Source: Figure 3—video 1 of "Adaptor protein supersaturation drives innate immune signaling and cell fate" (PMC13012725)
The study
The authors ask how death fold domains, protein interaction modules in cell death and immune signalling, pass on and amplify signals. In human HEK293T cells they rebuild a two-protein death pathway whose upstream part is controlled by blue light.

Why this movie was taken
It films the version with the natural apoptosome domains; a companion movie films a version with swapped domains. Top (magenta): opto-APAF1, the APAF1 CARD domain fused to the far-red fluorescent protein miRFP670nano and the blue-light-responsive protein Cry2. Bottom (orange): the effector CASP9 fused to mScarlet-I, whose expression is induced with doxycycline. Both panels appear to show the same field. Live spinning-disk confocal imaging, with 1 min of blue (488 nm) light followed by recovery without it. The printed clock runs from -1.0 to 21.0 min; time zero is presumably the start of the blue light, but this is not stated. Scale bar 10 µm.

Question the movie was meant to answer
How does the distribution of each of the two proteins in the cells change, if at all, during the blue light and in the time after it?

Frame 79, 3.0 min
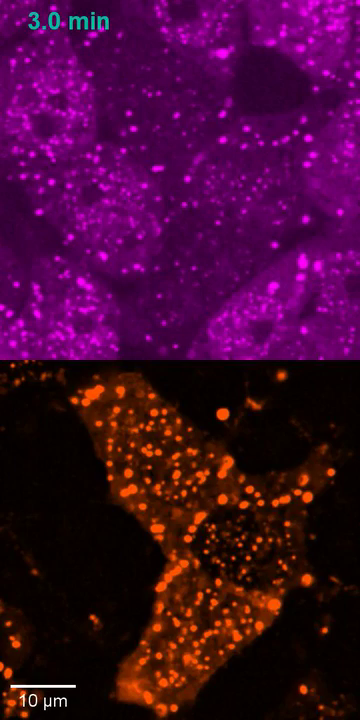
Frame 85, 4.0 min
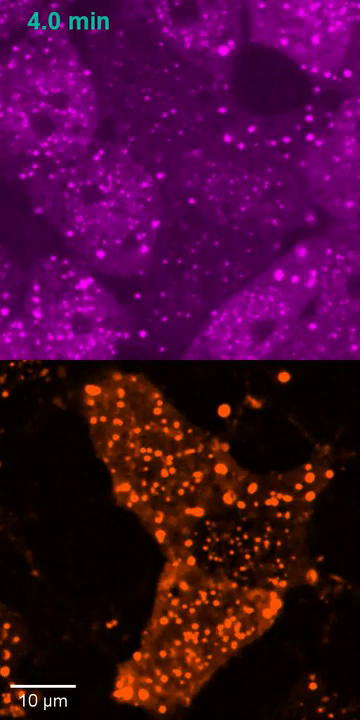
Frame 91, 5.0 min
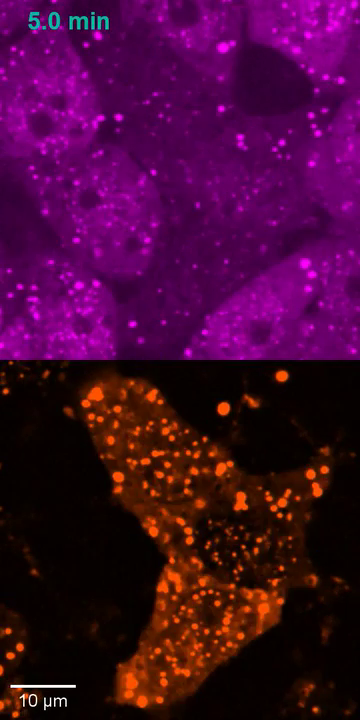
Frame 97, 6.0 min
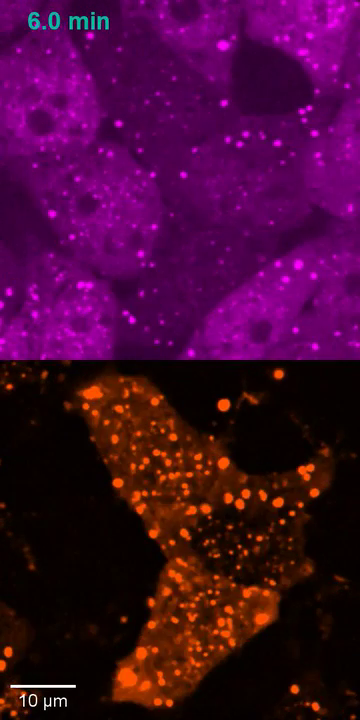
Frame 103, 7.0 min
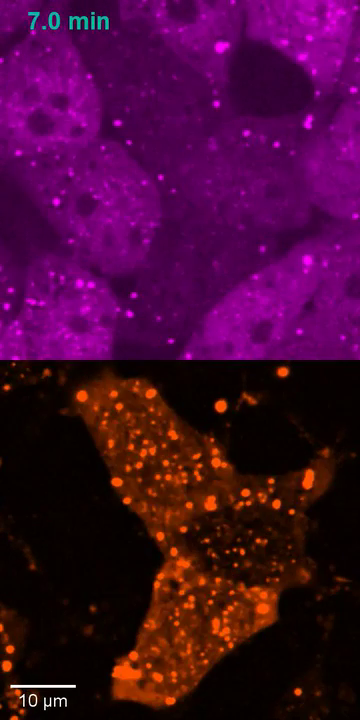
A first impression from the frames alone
Opto-APAF1 may be retained longest where CASP9 is abundant, so the effector may stabilise its own scaffold. The central cells contain little opto-APAF1, so their light-driven clusters would be expected to be the weakest and shortest lived. Yet from about 9 to 15 min, apart from the lower-left neighbour and a few peripheral puncta, many of the remaining distinct opto-APAF1 puncta lie on CASP9 bodies in these cells, while the brighter neighbours are nearly smooth. In the CASP9-poor nucleus of the same cell, opto-APAF1 puncta are lost early. This pattern would fit multivalent CARD contacts from CASP9 holding APAF1 together after Cry2 reverts, so the lag would run in both directions. A difference between cytoplasm and nucleus, or body size alone, could give the same pattern.

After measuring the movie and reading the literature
Late APAF1 clusters sit outside nuclei, whatever CASP9
After the blue light ends, the last light-driven APAF1 clusters are found mostly outside the nucleus in all three cells with visible CASP9, and in what looks like cytoplasm of three cells without it, so this movie does not show that CASP9 holds its own scaffold together.

The tests that would settle this claim, with and without doxycycline, a CARD mutant and a nuclear marker, cannot be run on this movie. What follows concerns one field: three CASP9-positive cells and six neighbours without visible CASP9.

Blue light gathers opto-APAF1 into many small clusters, and CASP9 joins them where it is expressed. In the dark both disperse. The first reader saw the last opto-APAF1 clusters on CASP9 bodies in cells with little opto-APAF1, and proposed that the effector holds its scaffold together.

The sighting is real. From 9 to 15 min puncta remain in the cytoplasm of the CASP9-positive cells and lie on CASP9 about two to three times more often than chance. Bleed-through does not explain it. But at equal contrast the neighbours carry a similar density of late puncta: 5.3 against 5.4 per 10,000 pixels at 11 min, with more in neighbours at 9-10 min and fewer at 12-14 min.

The movie holds a partial test. Two nuclei are CASP9-rich and one has about a quarter as much. From 3 min their clusters decay alike, with half-times of 2.7, 2.5 and 2.5 min, and puncta with more CASP9 in the rich nuclei last no longer (correlation 0.02, 146 puncta). Slow decay belongs to the cytoplasm: in 3 of 3 CASP9-positive cells it outlasts the nucleus (5.0-6.3 min). In three presumed cytoplasmic strips of CASP9-negative cells half-times are 8.4, 4.4 and 3.8 min; late puncta are denser there than in the interior in 3 of 3, though only two decay measurably slower. In the slowest strip 42 of 43 late sightings have no CASP9. At matched brightness, nuclear and cytoplasmic puncta differ little, so body size does much of the work. Location and size are thus the simpler reading, but they are inferred.

Some measurements lean the other way. Measured from the end of light, the two CASP9-rich nuclei keep 0.69 and 0.83 of their signal at 4-6 min, against 0.35-0.55 elsewhere. This crosses a break in the recording: the pattern changes completely between labels 2.0 and 3.0 min and CASP9 brightness jumps by half. In cytoplasm, without the lower-left strip, CASP9-positive cells are 1.6 min slower, with an interval touching zero; with it there is no difference. A modest effect of CASP9 is not excluded.

The paper's Figure 3C plots both decays per cell without a split by CASP9 level or compartment. Caspase-9 is already known to be required for Apaf1 foci to form. The companion movie cannot test the idea, because its clusters do not dissolve.

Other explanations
1. CASP9 holds opto-APAF1 together after Cry2 reverts (about 20%). FOR: relative to the end of light, signal kept at 4-6 min is 0.69 (0.51-0.88) and 0.83 (0.64-1.02) in the two CASP9-rich nuclei, v 0.52 (0.41-0.62) in the CASP9-poor one and 0.35-0.55 in six CASP9-negative interiors; bleed-through correction does not remove it. Within the CASP9-poor nucleus the punctum-level correlation is 0.25 (77 puncta). In cytoplasm, leaving out the lower-left strip, CASP9-positive cells are 1.6 min slower (interval about 0 to 3.7). AGAINST: including that strip the difference is 0.1 min (-18 to 2.9). The early nuclear contrast spans the break between labels 2.0 and 3.0, intervals overlap for one of the two nuclei (and for neighbour TR, 0.35-0.88), and it is gone by 8 min. Correlation 0.02 in CASP9-rich nuclei; median next-minute retention 0.57 there v 0.62 in the CASP9-poor one.
2. Pre-existing or vesicle-associated bodies (about 15% as main cause of late puncta). FOR: some puncta pre-date light, and lower-left late puncta ring dark vesicles. AGAINST: few puncta in CASP9-positive cells pre-date light (about 1 per 1e4 px).
3. Bleed-through (under 5%): CASP9 bodies before light have median opto-APAF1 excess 0.2.
4. Chance overlap: rejected. Overlap shows co-assembly only, not stabilisation.

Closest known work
Nearest: PMC12552632 (opened in passages): Apaf1-GFP foci in apoptotic cells are transient, contain caspase-9 and need caspase-9 to form (4% of knockout v 36% of wild-type HCT116 cells). The authors propose a role for caspase-9 in organising foci and link disassembly to its depletion. Same: caspase-9 acting back on Apaf1 assembly. Differs: not a Cry2-driven CARD, hours not minutes, formation rather than decay. Left as new here: only a compartment and size pattern in the decay of light-driven clusters, from one field, and an unproven early hint.
PMC5123071 (opened in passages): procaspase-9 dimerises in the apoptosome, raising its own avidity; cleavage releases it. Same: avidity between the pair. Differs: biochemical, concerns caspase-9 leaving, not Apaf1 holding together.
PMC13012725 (source, opened): bulk decay of both proteins. PMC10055258 (its preprint, opened in passages).
Not opened, abstracts only: PMC5482817 (CRY2clust), PMC10754905 (CRY2 caspase-8), PMC9342958 (BCL10).

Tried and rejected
Half-times normalised to the end of light gave 6.1-6.2 min in CASP9-rich nuclei against 4.3-5.5 min elsewhere, which looked like support; the step at labels 2.0-3.0 puts that baseline in another acquisition segment, and fits from 3 min remove the difference. Brightness-matched tracking against neighbours gave longer survival in CASP9-negative cells, also against the hypothesis, but was not relied on because dense puncta and a fixed threshold inflate it. A pure compartment effect was tested by brightness-matching within CASP9-positive cells and is weak, so size was added to the explanation. Searches for light-off persistence of Cry2 clusters stabilised by a client found no direct precedent.

